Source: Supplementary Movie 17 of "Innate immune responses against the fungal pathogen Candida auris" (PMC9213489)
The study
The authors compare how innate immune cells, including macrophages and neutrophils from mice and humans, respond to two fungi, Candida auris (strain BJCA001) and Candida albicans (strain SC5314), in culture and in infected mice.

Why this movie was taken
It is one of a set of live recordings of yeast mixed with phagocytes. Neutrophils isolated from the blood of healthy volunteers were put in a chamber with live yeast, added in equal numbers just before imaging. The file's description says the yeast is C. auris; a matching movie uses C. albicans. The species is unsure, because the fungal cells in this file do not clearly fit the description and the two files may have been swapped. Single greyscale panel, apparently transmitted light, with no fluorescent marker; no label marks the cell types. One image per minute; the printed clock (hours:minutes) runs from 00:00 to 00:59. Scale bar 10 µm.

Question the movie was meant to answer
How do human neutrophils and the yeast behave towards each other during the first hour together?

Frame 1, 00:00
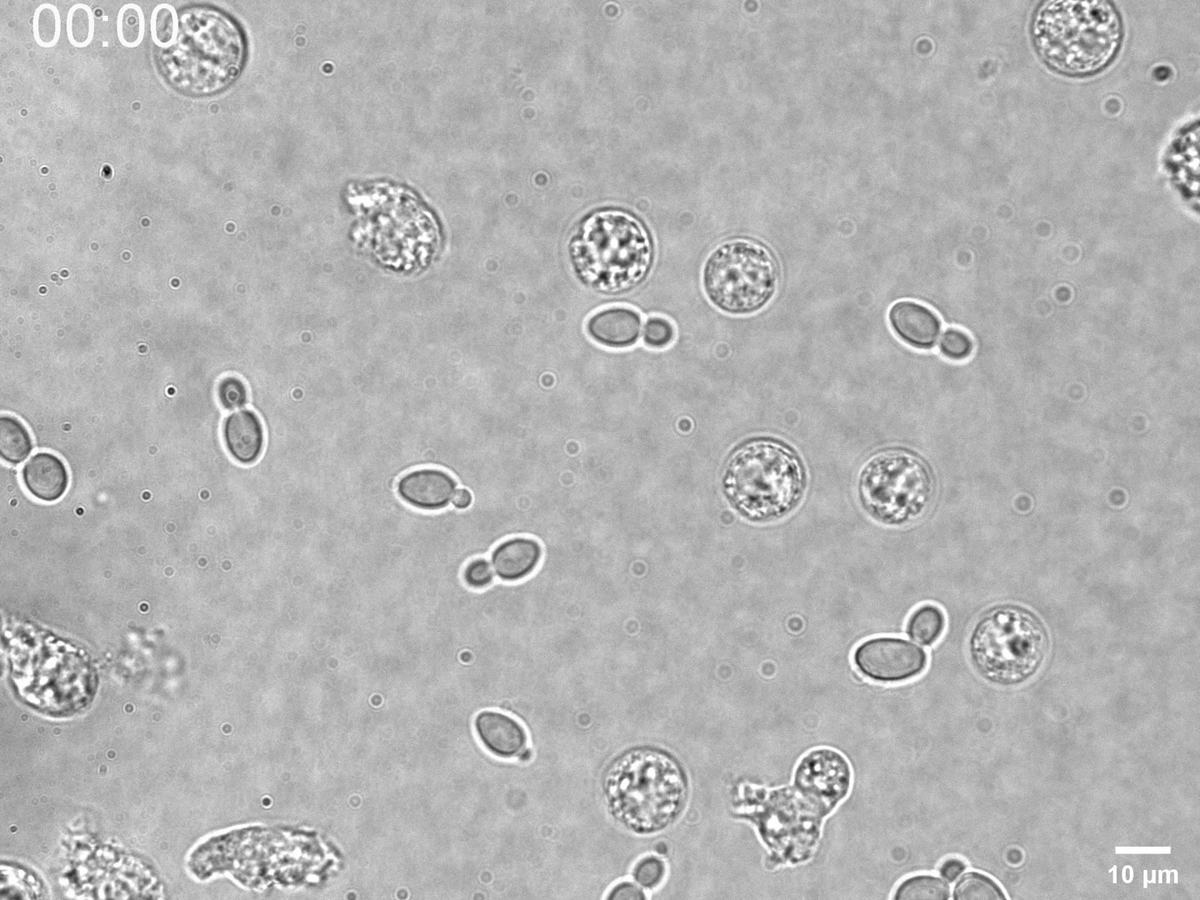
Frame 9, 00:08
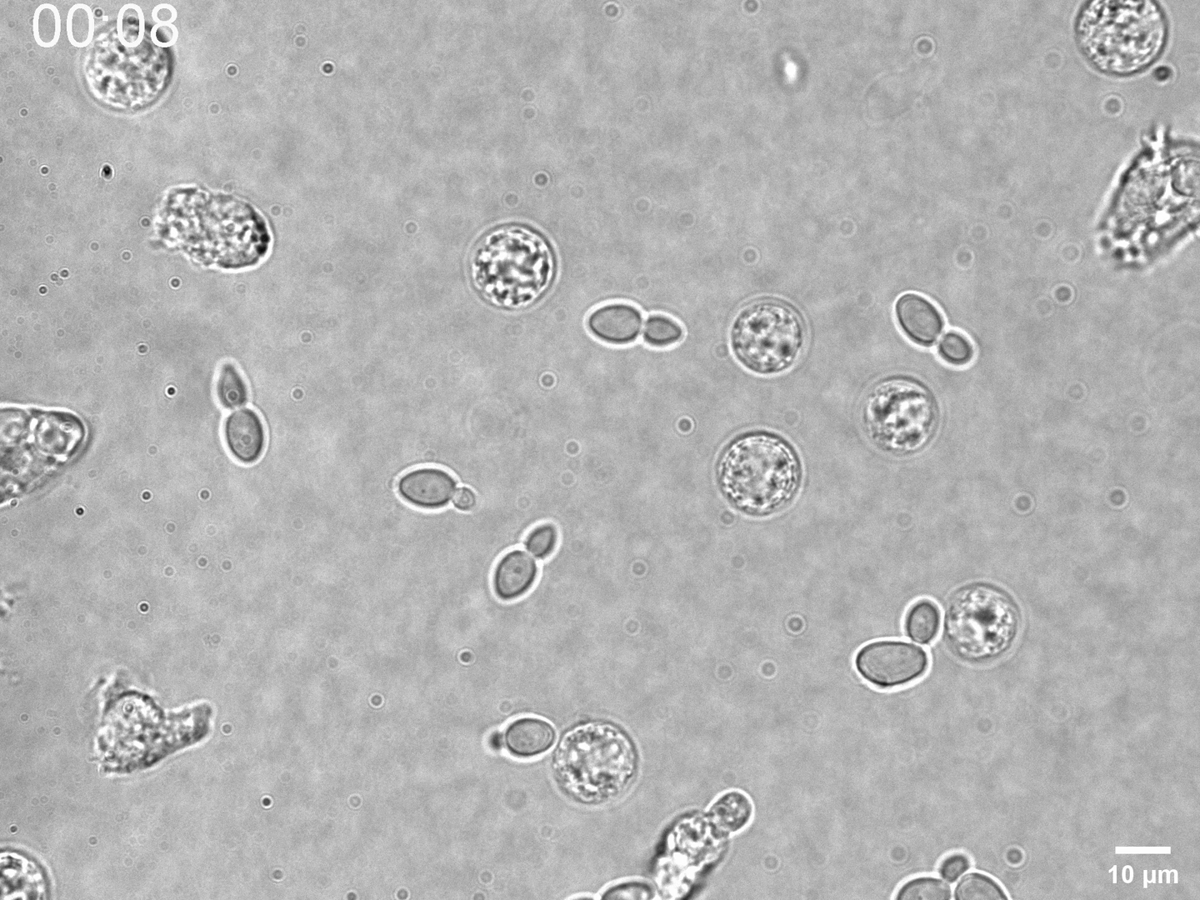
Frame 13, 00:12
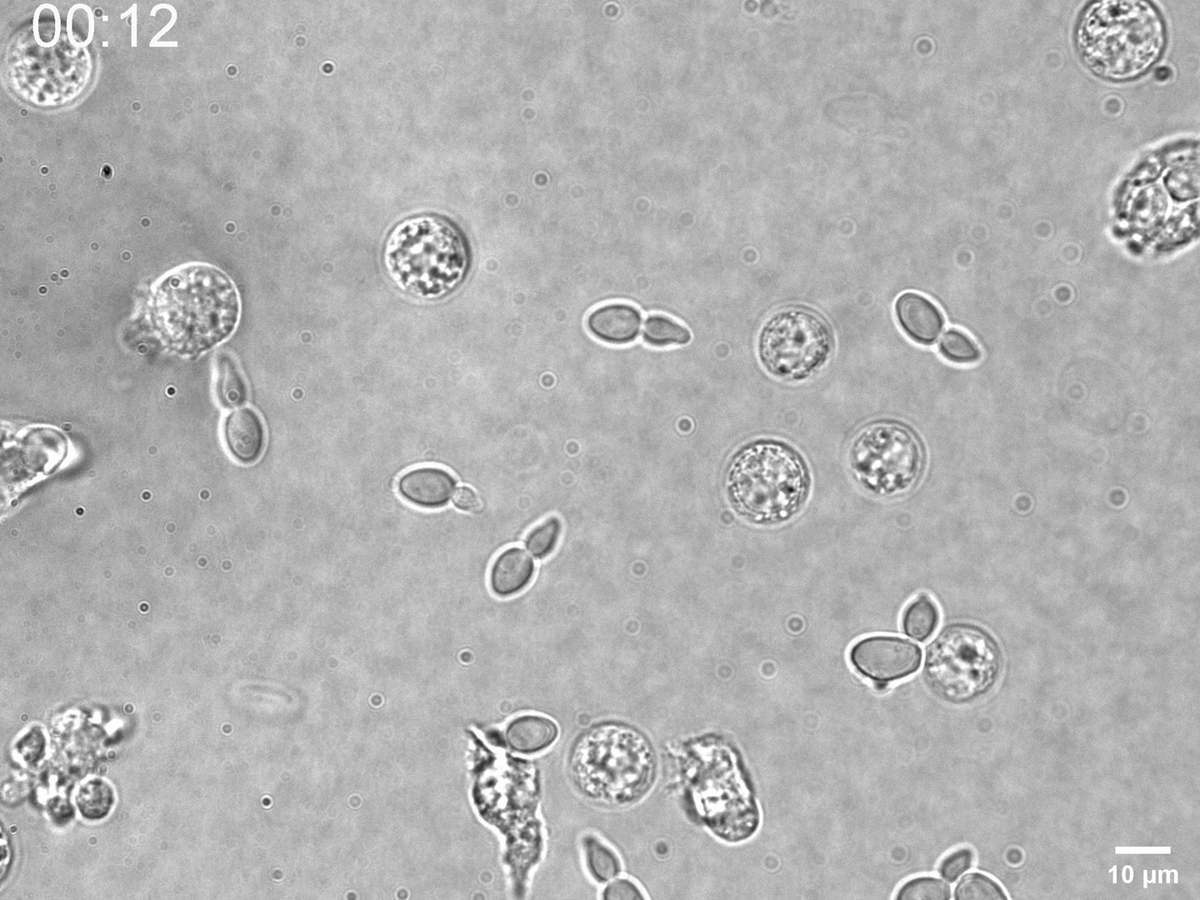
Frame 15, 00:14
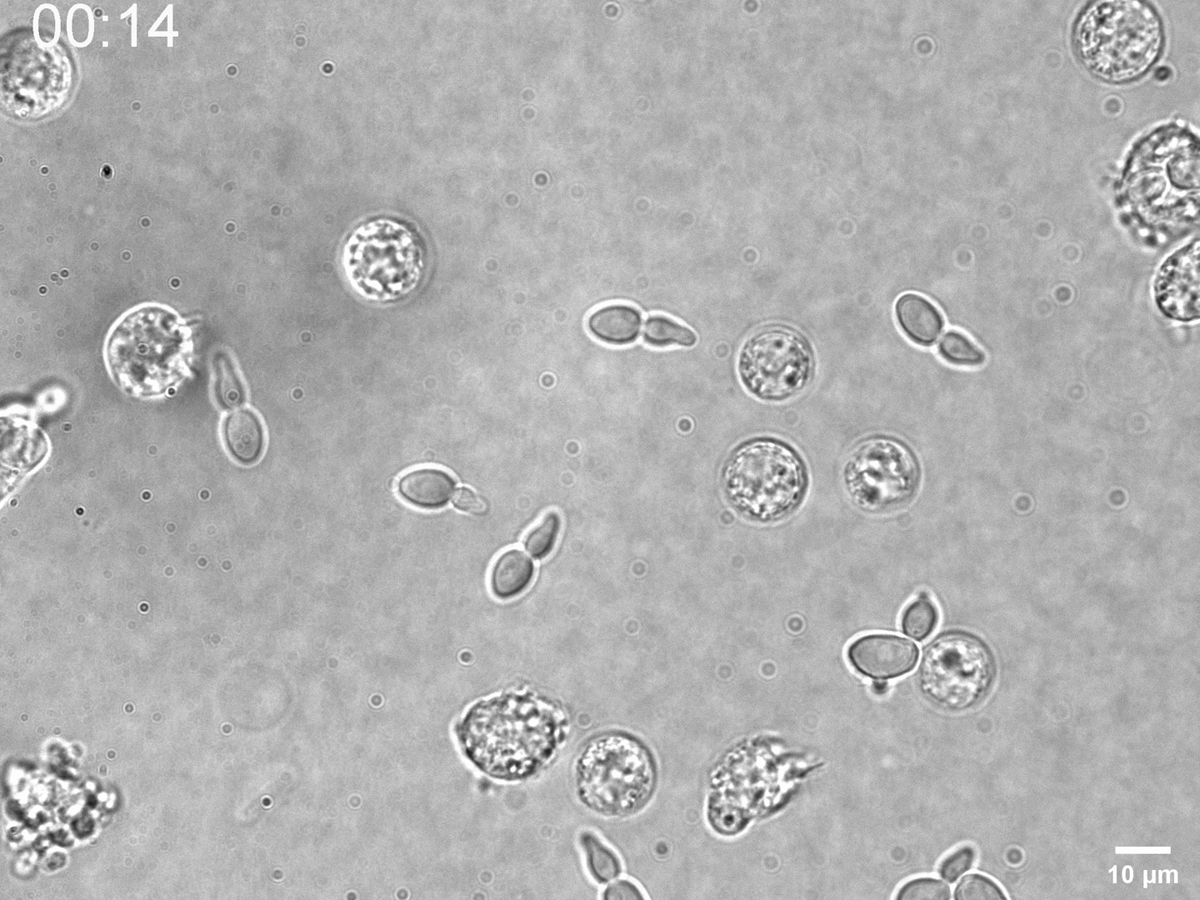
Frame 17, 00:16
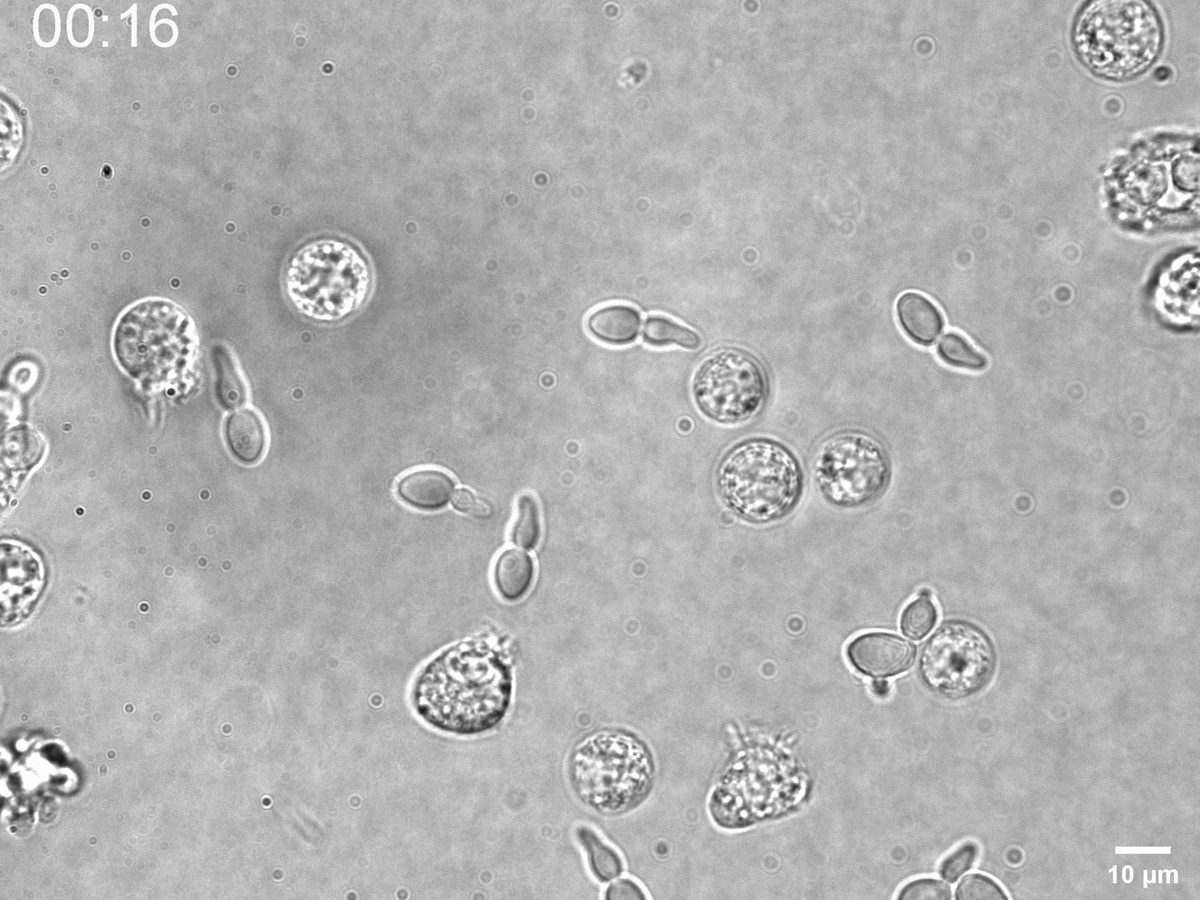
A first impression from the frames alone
A round, unpolarised cell travels steadily to a filamenting yeast, then stays there without eating it. The frames show this cell staying round, with no visible front or tail, while it moves roughly 55-60 µm (by the printed scale bar) toward the left from 00:00 to about 00:18. It then wanders only a few micrometres around the upper-left yeast until 00:59. The notes called its short steps drift. Over the whole path, though, it goes too far in one direction for thermal motion of a sphere this size (established physics, my rough estimate: about 10 µm along one axis in 18 min). A neighbouring round cell moves down and to the right instead, and the largest central one hardly moves, so uniform flow does not explain it. Guesses: very weak adhesion with invisible cortical or swimming-type motility, local convection, or passive trapping on arrival. If the motion is active, sensing and travel would be intact here while engulfment is missing.

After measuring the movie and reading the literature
A round neutrophil drifts; hunting is not shown
One round, unpolarised human neutrophil really does move steadily to a sprouting yeast and linger there without eating it, but some other round cells and empty ring-like particles drift too, so passive carriage by fluid is more likely than hunting, although it is not proven.

What is missing comes first. Nobody measured fluid flow at the height of this cell, and the movie has no beads, dead cells or actin inhibitor. Its cause of motion is therefore inferred.

What is seen is sound. One of eight round neutrophils tracked from the start stays a smooth granular sphere for the hour, leaves one budding yeast, travels 59 µm left in 19 minutes on the printed bar, and then lingers by another yeast without eating it. The run is nearly ballistic and too long for a random walk with its own step size. The first reader was right about that. Contact comes at about frames 30-37, later than stated.

Is it hunting? Nothing shown requires it. There is no front or tail. Its jitter is close to that of a passive sphere. Round cell G, upper left, moves 25 µm left while this one moves 30. A faint empty ring, perhaps a red-cell ghost (inference), also crosses leftward and passes the same yeast. In companion Movie 18, five of seven round cells drift down-frame, a ring drifts down and right, and one cell sits by a budding yeast, then leaves without eating. Unattached objects in these two recordings do get carried.

Other measurements cut against simple flow. In frames 1-12 only two of eight round cells clearly go left; three go right and one is fixed. Step correlations between cells are mostly near zero. The ring and the cell do not keep pace: between frames 20 and 30 the ring goes 43 µm left while the cell goes about 3 µm right. Only an uneven, changing flow with unequal sticking would fit. I put passive carriage at about 65%, active movement at 12%, and a passing overhead object at 8%. Ring positions were hand-seeded after automatic tracking failed.

The stay beside the yeast is weak evidence too: its closeness is marginal on one test (P = 0.03) and unremarkable on the other (P = 0.16).

The paper's passages I read report uptake only. Supplementary Fig. 6g prints this field, with this cell beside the forked yeast, as C. albicans, so the Movie 17 and 18 labels appear swapped. In the nearest opened study, human neutrophils reach C. albicans at 7.8 µm/min and engulf it.

Verdict: a real single track, probably passive; sensing without eating is not shown. Round-cell displacement in these two recordings should not be counted as migration without a flow control.

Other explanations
1. Active motility (swimming or hidden cortical crawling), about 12%. For: persistent run beyond diffusion; 6 of 7 other round cells do not clearly share it; the ring does not keep pace. Against: no polarity or protrusion seen at 1 frame/min, G and Movie 18 cells drift alike, A starts beside another yeast and leaves it, run ends around frame 19.
2. Disturbance from the dark out-of-focus object passing overhead, frames 10-34, about 8%. For: A's fastest run (frames 10-19) overlaps it, and the ring speeds up during it. Against: A and G already moved left before; the shadow goes right and down.
3. Pure Brownian motion, about 5%. For: step size fits. Against: run 2.8-10 thermal SD.
4. Tow by a strand from the polarised neutrophil ahead, about 3%. No strand seen; A is fastest while that cell stays near the yeast.
5. Unresolved, about 7%.
Separate question, after arrival: loose adhesion to the yeast or chance neighbourhood cannot be told apart (P = 0.03 and 0.16). Track swap is excluded.

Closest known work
Nearest opened: PMC3809565, human PMNs with C. albicans at 1-min intervals, PMNs tracked moving to fungi at 0.13 µm/s (7.8 µm/min) and engulfing. Same cells and type of assay; here one round cell at 3.1 µm/min does not engulf. What is left as new is one unexplained track, not a behaviour.
PMC6106086 (opened): human neutrophils look rounded and rarely engage C. auris; here the yeast is C. albicans, and no drift is reported in the passages read.
PMC3305454 (not opened, abstract): macrophage migration treated as a stage separate from engulfment.
PMC12148041, PMC3212573, PMC3770602 (not opened, abstracts): amoeboid swimming; the first two describe cell deformation or pseudopods, not seen here.
PMC2895083, remembered as a paper on swimming neutrophils, was unavailable, so not tested.

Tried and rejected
Threshold segmentation merged cells with yeast. First tracking script returned nothing, rewritten. Automatic ring tracker locked onto yeast edges; replaced by hand-seeded refinement, weakest scores 6.8 at frame 30 here and 4-5 at frames 22-24 in Movie 18. Shared-flow test by step correlation: mostly near zero, some negative, A-G 0.39 in x; it gives no support for flow, and thermal noise in single steps limits it. My first draft said the ring moved 'at the same rate' as A; matched windows contradict that, so the claim was dropped and the flow explanation lowered from 80% to 65%. In Movie 18, cell c was lost after 3 frames and cell a barely moved (-4, -8 µm in 29 min, opposite to the others), so neither supports the shared drift; g lies at the frame edge and later stops; d was near-round and turned active at about frames 10-12.

